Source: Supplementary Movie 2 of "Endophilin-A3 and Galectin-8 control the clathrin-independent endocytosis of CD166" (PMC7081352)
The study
The authors examine how CD166 (ALCAM), an adhesion protein on the surface of cancer cells, is taken into cells, and which proteins take part. They follow it with antibodies that bind CD166 on living cells.

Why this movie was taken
It is part of the live imaging of CD166 under unperturbed conditions. The cell is a human U2OS osteosarcoma cell, genome-edited so that its own clathrin light chain A carries mRFP (shown in green). It was incubated for 1 min with anti-CD166 antibody coupled to the dye ATTO647N (shown in red), then moved to a lattice light-sheet microscope at 30 °C; imaging started within 2-3 min. A full volume of 60 planes was recorded every 3 s; the movie shows one slice as a side view. Two boxed regions are enlarged in insets, and a circle marks a spot in the left inset. The printed clock runs from 0 to 147 s. The length of the scale bar is not stated for this movie.

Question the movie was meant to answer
How do antibody-labelled CD166 spots behave over time at and near the cell surface, and how does their position relate to that of clathrin?

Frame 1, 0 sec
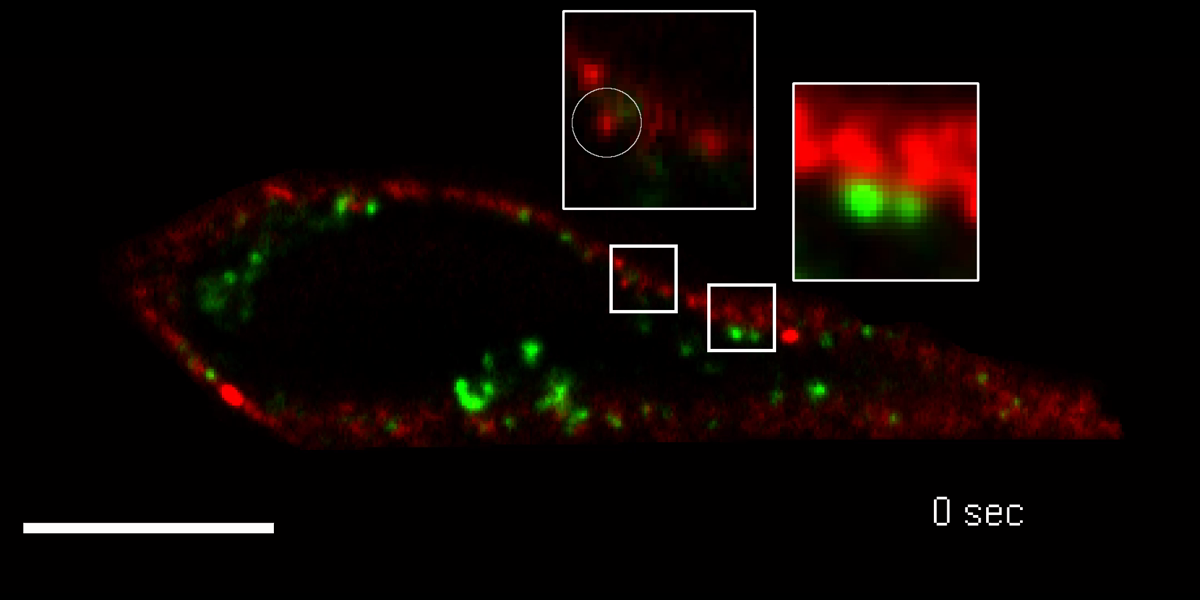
This osteosarcoma cell carries CD166, an adhesion protein, across its plasma membrane, and the experiment asks how the protein leaves that surface. In clathrin-mediated uptake, adaptors gather cargo and clathrin builds a coat that bends the membrane into a vesicle, typically over tens of seconds to a couple of minutes; the coat is then shed. Clathrin-independent routes instead bend membrane with other proteins, such as BAR-domain proteins and actin. If CD166 uses coated pits, its spots should gather with clathrin before moving inward; if not, they should leave without it.

At this first time point CD166 is still mostly at the surface: the antibody traces the cell's outline as an uneven, patchy rim, while the large dark interior, probably mostly nucleus, is nearly free of it. Two very intense spots could be dense CD166 clusters or antibody aggregates. Clathrin light chain marks small puncta along the membrane, probably coated pits, and larger clumps deeper inside, probably on the trans-Golgi network and endosomes. The circled CD166 spot is already distinct, just inside the upper rim, so its origin precedes the recording; clathrin lies about one spot width to its side. In the other enlarged region, two clathrin structures sit just beneath CD166-rich membrane, touching it but largely separate. One frame cannot show whether any spot is being internalised.

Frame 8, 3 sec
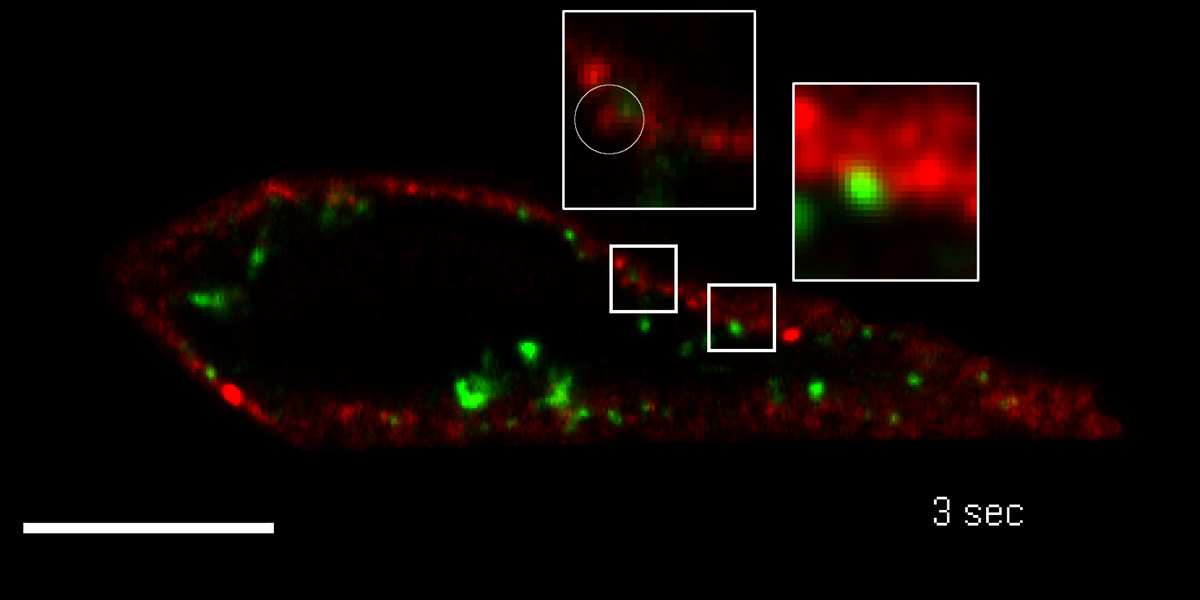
Three seconds is too short for a coated pit to form and pinch off, so the differences here mostly reflect how mobile the clathrin structures are. In the right-hand enlarged region, the weaker of the two clathrin structures has gone and the brighter one remains, now slightly overlapping the lower edge of the CD166-rich membrane. The lost one may have shed its coat, but moving out of this single slice is as likely, and the overlap is too small to show CD166 loading. Clathrin clumps deeper inside, near the cell's blunt end, have changed shape or position, which fits mobile endosomes or Golgi-derived carriers better than anchored pits.

The circled CD166 spot is still near the upper membrane, dimmer and more diffuse, with faint clathrin beside it rather than on it. That dimming could be flicker. The surface CD166 rim and the two intense spots have hardly moved, so no uptake is visible yet.

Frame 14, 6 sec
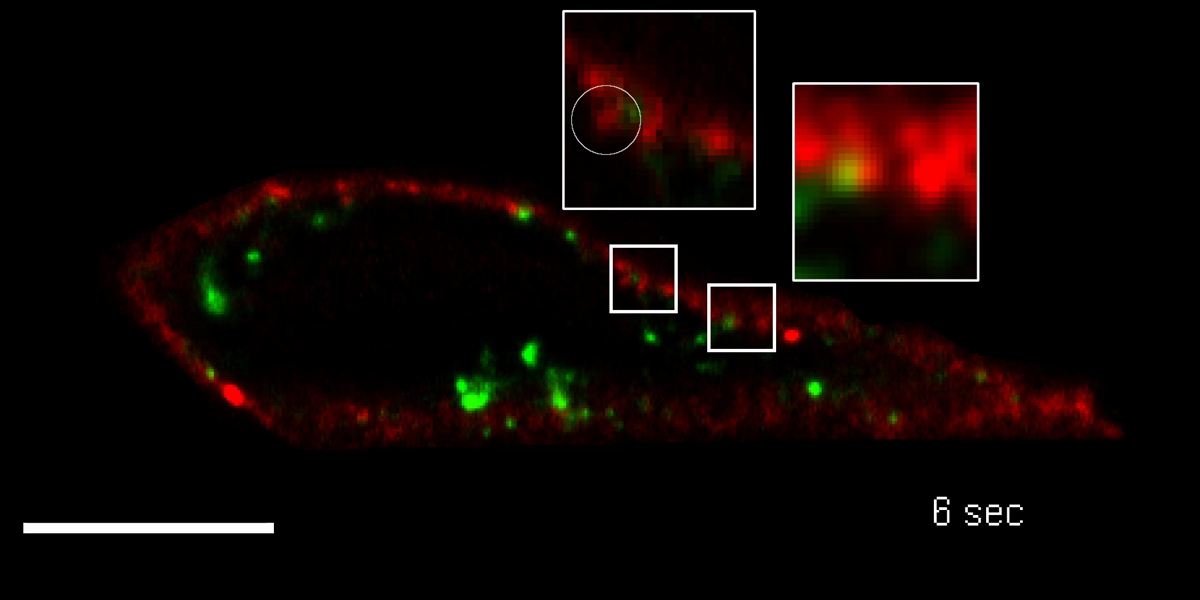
In the right-hand enlarged region, the clathrin structure now overlaps CD166-rich membrane, but this is weak evidence that it is taking up CD166. It has dimmed and sits slightly farther outward, within the CD166 layer rather than at its lower edge, which is the opposite of an inward-moving vesicle. If it is the same structure, it could be a pit with some CD166 in it. Equally, it could be a mobile carrier passing close to labelled membrane, or two objects blurred together by limited resolution. Lasting overlap followed by joint inward movement would favour loading.

The circled CD166 spot persists near the upper membrane, with clathrin still faint and beside it, so no coat has visibly gathered on it. Clathrin clumps near the blunt end have again changed shape and position, supporting mobile endosomes or carriers, while the CD166 rim and two intense spots stay in place. No internalisation is visible yet.

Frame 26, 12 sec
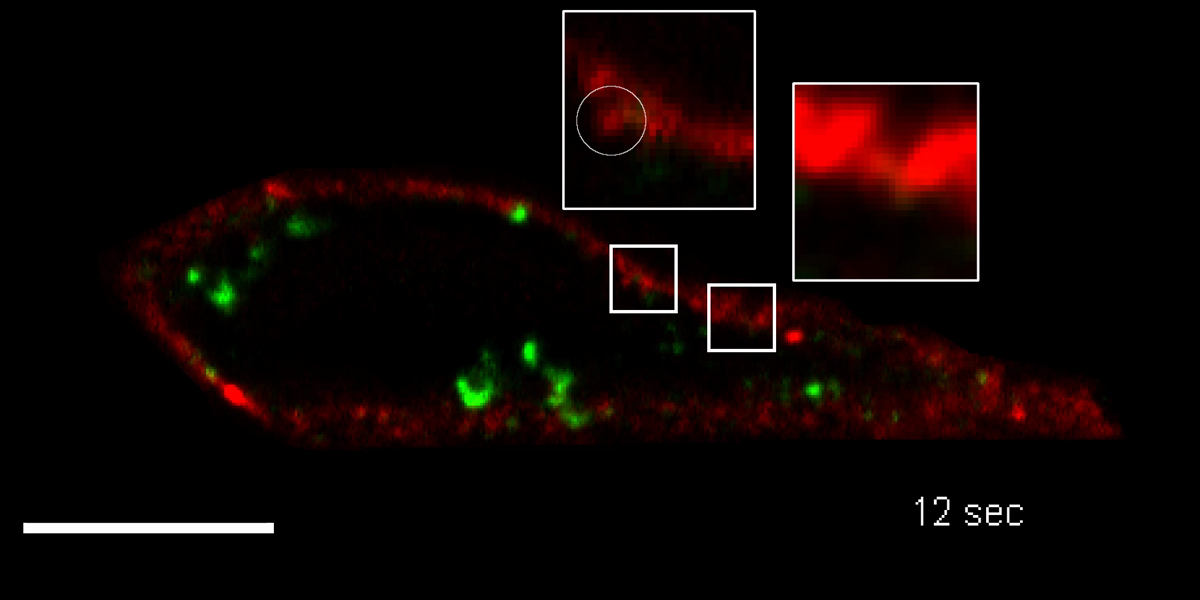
The clathrin–CD166 overlap in the right-hand region did not last, which weakens the idea that a coated pit was loading CD166 there. The clathrin structure was gone by 9 s, leaving a nearly continuous band of CD166 with no inward-moving spot. A pit holding cargo normally stays put for tens of seconds, so this was more likely a mobile carrier passing the membrane or a structure leaving the slice. By 12 s the CD166 band has separated into two patches, with a trace of clathrin at the lower edge of the gap, too faint to call a new coat. Lateral CD166 movement or slight membrane folding could produce this.

By contrast, a clathrin spot on the membrane above the nucleus has held its place throughout, as a pit or flat clathrin patch would, without visible CD166 build-up. The circled CD166 spot remains just under or within the upper rim, with only weak clathrin at its side. It has not clearly moved inward.

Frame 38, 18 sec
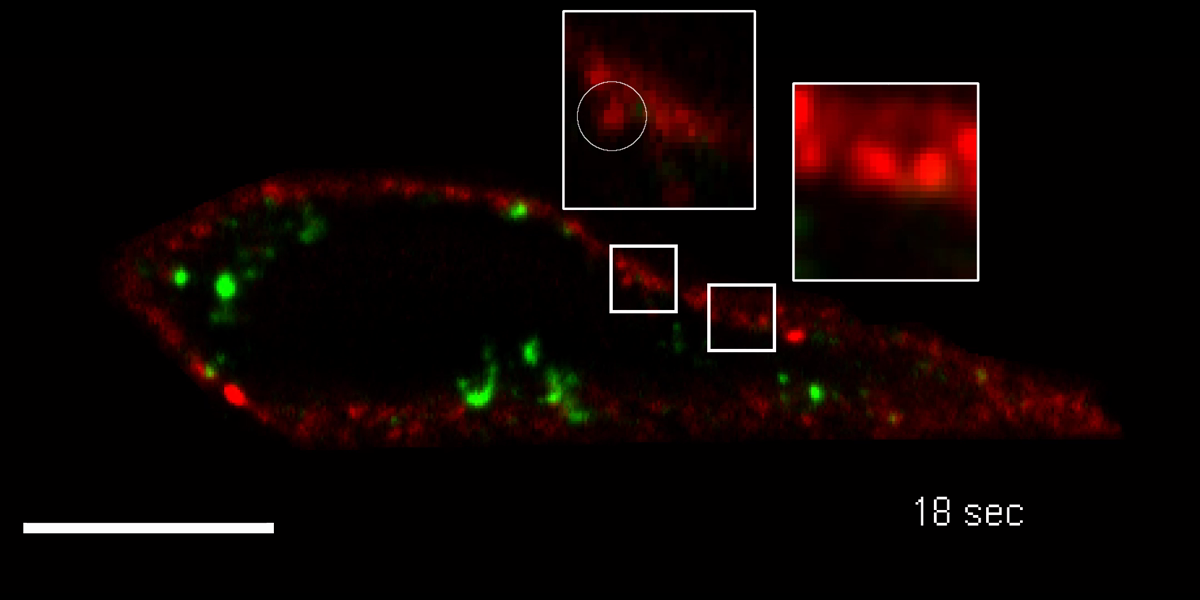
CD166 on the upper membrane is now resolving into discrete clusters, but none has clearly left the surface. In the right-hand enlarged region, the two broad patches broke up by 15 s, and by 18 s two compact CD166 spots sit at the inner edge of the layer. Local clustering could produce this, as could small membrane folds crossing the slice. A clathrin structure appeared just beneath the layer at 15 s; by 18 s only a weak signal remains, along the inner edge of one CD166 spot. That could be an early coat, but such contacts here have lasted only seconds, so a passing carrier is as plausible.

The circled CD166 spot looks rounder and more distinct from the rim, with almost no clathrin on it. It has not moved deeper, so this may be a budding intermediate or just a surface cluster seen more clearly. Near the blunt end, clathrin has become concentrated in two compact, bright bodies, one larger, consistent with endosomal or Golgi-derived membranes rearranging.

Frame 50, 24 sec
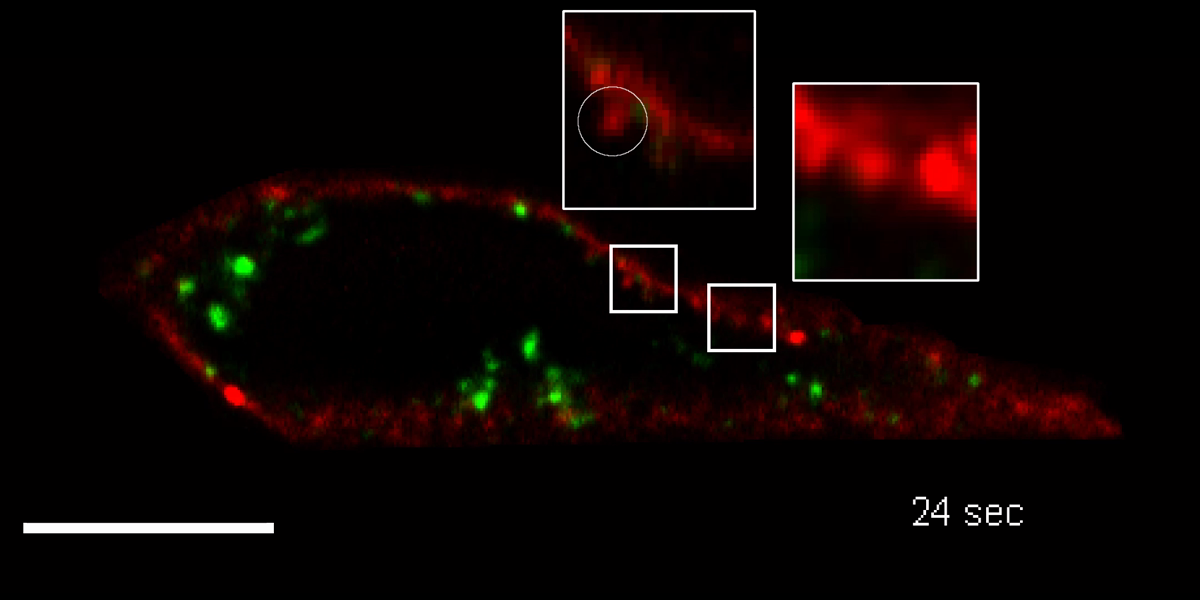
The circled CD166 spot now looks more like a membrane bud or short tubule, though it has not clearly detached. At 21 s it was blurred into the rim. By 24 s it stands on the cytoplasmic side of a thinner, sharper rim, slightly elongated and apparently still joined to it. Weak clathrin stays at its side, toward the rim, rather than covering it. This would suit clathrin-independent budding, but a small membrane fold or a coat too faint to detect remains possible.

In the right-hand enlarged region, the weak clathrin contact had gone by 21 s, so it was not a lasting coat. CD166 there changed from two spots to three and then to two main ones, one larger and brighter, without clathrin on it or clear inward movement. Surface clusters probably merged or shifted through the slice.

The clathrin spot above the nucleus still holds its place. Near the blunt end, the two compact clathrin bodies of 18-21 s have become three, as expected of mobile endosomes or carriers.

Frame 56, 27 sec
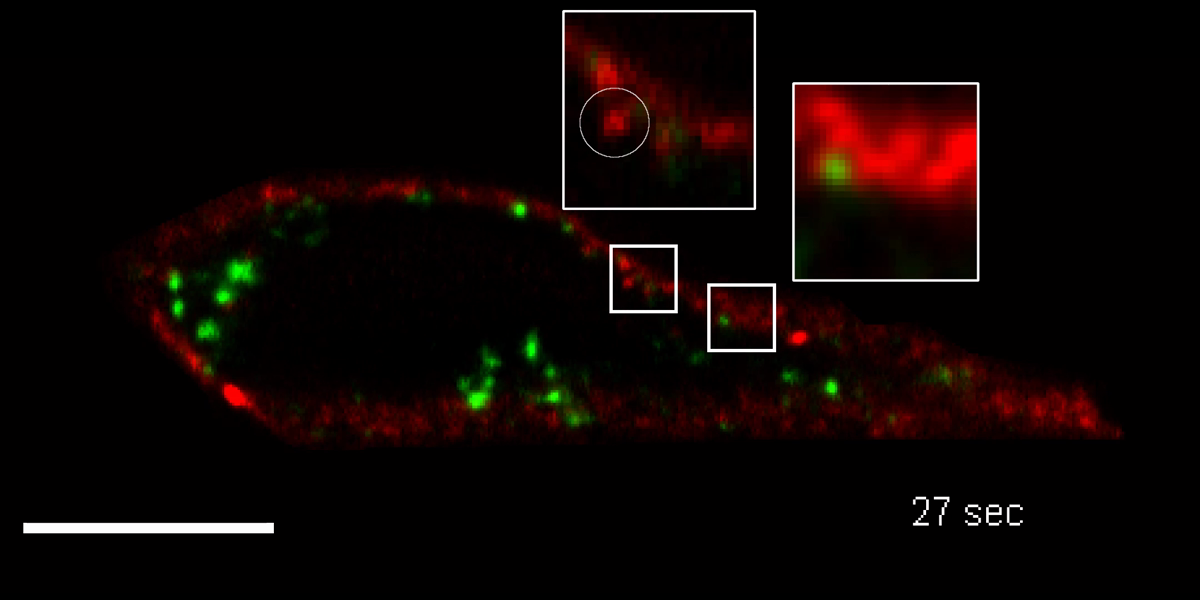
The circled CD166 spot now looks detached from the plasma membrane, the best candidate so far for an uptake event. The elongated bud seen at 24 s has become a compact, round spot with a dark gap between it and the rim, as expected if a neck has narrowed or been cut. It has hardly moved deeper, so a neck too thin to resolve, or lying outside this slice, could still connect it. No clathrin is visible on it, and the nearest weak signal is about one spot width to the side, as it has been since the start. A clathrin vesicle that had already shed its coat would also look bare. No coat has built up on the spot while it was watched, which favours a clathrin-independent route, but it was already there when recording began, so an earlier coat cannot be ruled out.

In the right-hand region, a clathrin structure has appeared within 3 s at the inner edge of the CD166 layer, partly overlapping it. That is fast for coat assembly, so it probably moved into the slice. The CD166 clusters there have blended back into an uneven band, so they were not stable buds.

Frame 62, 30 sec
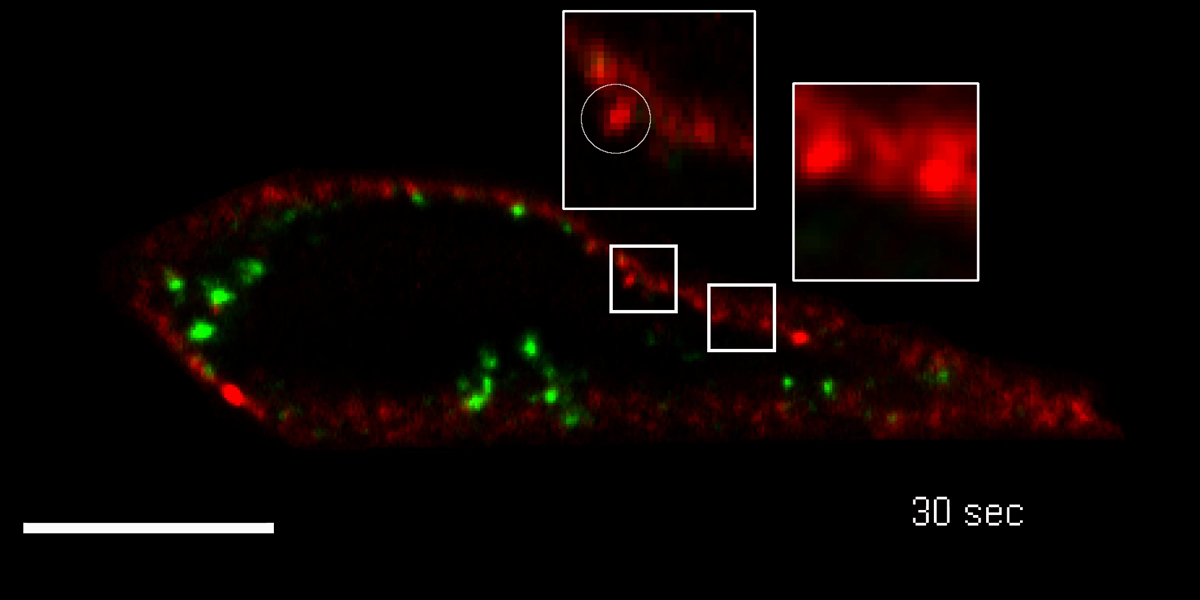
CD166 in the circled spot stays compact and free of visible clathrin, but it has not travelled inward. It is brighter and slightly elongated, and sits a little closer to the rim than at 27 s; the gap between them is narrower but just as dark. The persisting gap keeps detachment possible, while the small outward shift would suit either a bud on a thin, flexible neck swinging back or a new vesicle jostling beneath the membrane. The brightening may only mean that it is better centred in the slice. Faint clathrin overlaps CD166 on the neighbouring rim, so a coated pit may lie nearby, but not on this spot.

In the right-hand region, the clathrin contact seen at 27 s has gone, again too brief for typical coat assembly. Two compact CD166 clusters now stand at the inner edge of the surface layer, one close to where clathrin was. An uncoated, cargo-filled vesicle is possible there, but the cluster remains joined to the CD166 layer, so surface clustering or shifting folds is likelier.

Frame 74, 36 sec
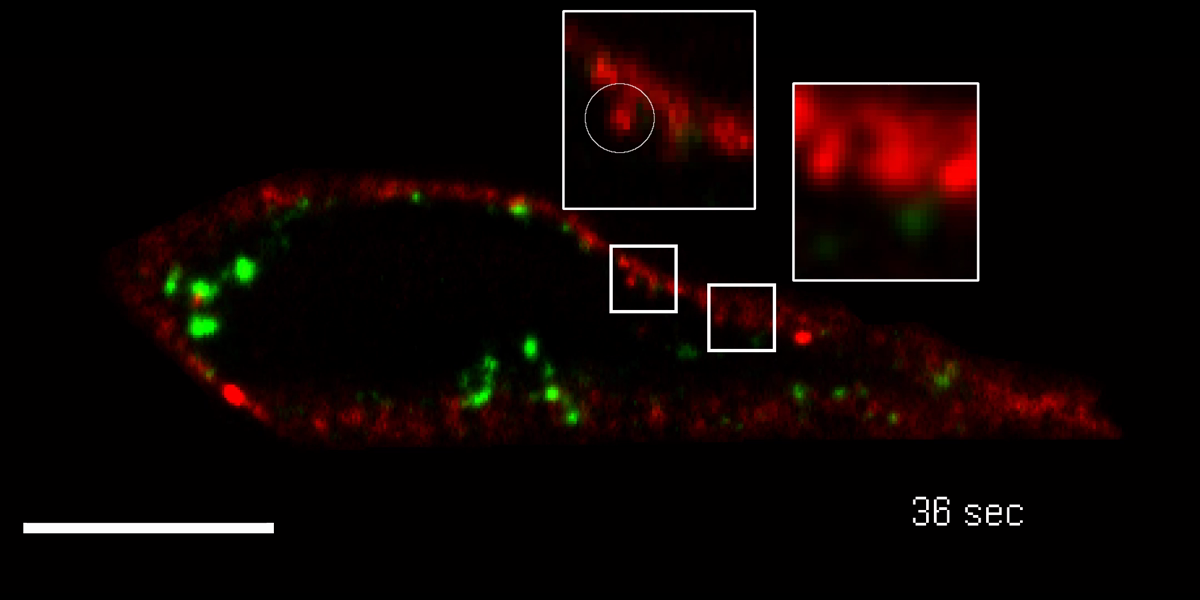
The circled CD166 spot still hovers just beneath the plasma membrane, without its own clathrin coat or clear inward travel. At 33 s it dimmed and stretched toward the rim, as if still tethered; by 36 s it is compact again, with a dark gap between them. This repeated change fits a bud on a thin, flexible neck better than the completed scission suggested at 27 s, although a free vesicle jostling under the membrane could look similar. Weak clathrin lies to the side, beneath neighbouring CD166-rich membrane.

In the right-hand region, CD166 clusters merged into a broad patch by 33 s and separated again by 36 s, so surface clusters or folds remain likelier than uptake. A clathrin structure has newly appeared beneath them, apart from the CD166 layer, probably a passing carrier.

Near the blunt end, a small CD166 signal stays beside the shifting clathrin bodies. It may be CD166 already inside an endosome, but its entry was not seen.

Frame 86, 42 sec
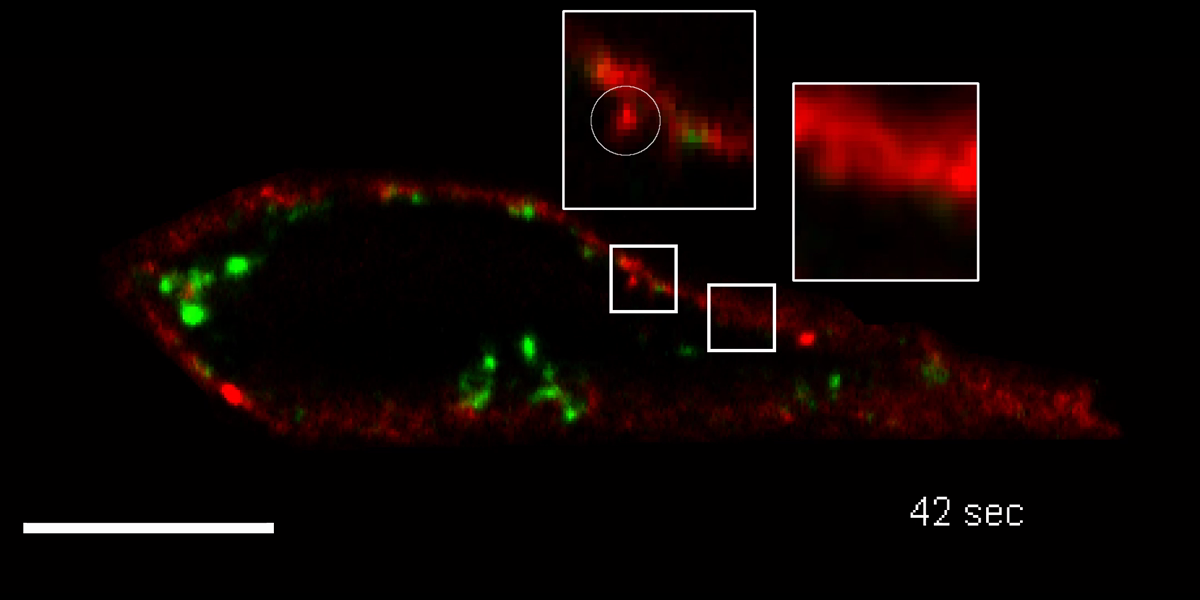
CD166 in the circled spot remains just beneath the plasma membrane without a visible clathrin coat. It was dim and diffuse at 39 s, then bright and drawn out toward the rim by 42 s, with faint signal reaching most of the way across. This again suits a bud or short tubule on a thin neck, though a nearby free vesicle blurred into the rim could look similar. Clathrin on the neighbouring membrane, weak at 36 s, has strengthened and now overlaps CD166 there, probably a coated pit growing or coming into the slice. Because clathrin can be detected so close by, its absence from the circled spot is more convincing, although a very small coat could still be missed.

In the right-hand region, the clathrin structure faded to a trace at the edge of the CD166 layer. The CD166 clusters blended into a continuous band, and no spot moved inward, so uptake there remains unsupported.

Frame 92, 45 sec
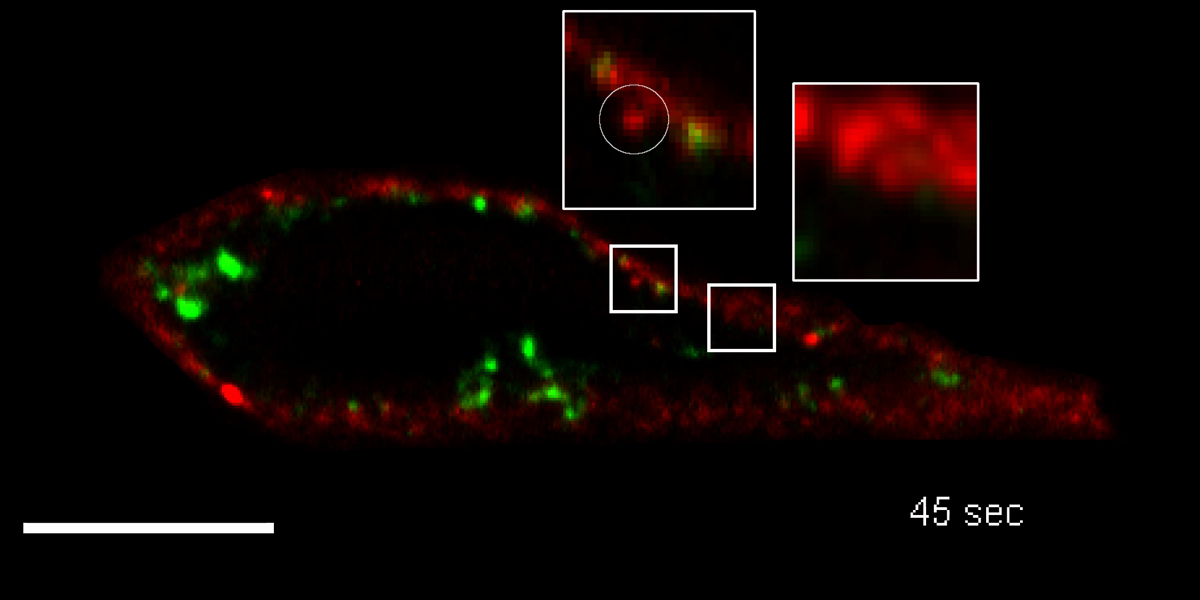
The circled CD166 spot is again compact and separated from the plasma membrane by a dark gap, and still has no visible clathrin coat. It has dimmed, lost the extension toward the rim seen at 42 s, and shifted slightly along the membrane rather than deeper. A bud on a flexible neck and a free vesicle jostling below the surface both remain possible, since similar gaps have closed before.

Clathrin now overlaps CD166 in two places on the rim flanking this spot. The one farther from the nucleus has strengthened again since 42 s and stayed in place, as a growing coated pit would. Some CD166 may therefore lie in coated pits, although dense surface labelling could overlap with clathrin by chance.

In the right-hand region, the CD166 band has broken into patches around a dimmer centre with a trace of clathrin, probably another fold or rearrangement. Clathrin has also appeared beside the nearby intense CD166 spot and at a new point above the nucleus; both arrived within 3 s, too fast to call new pits.

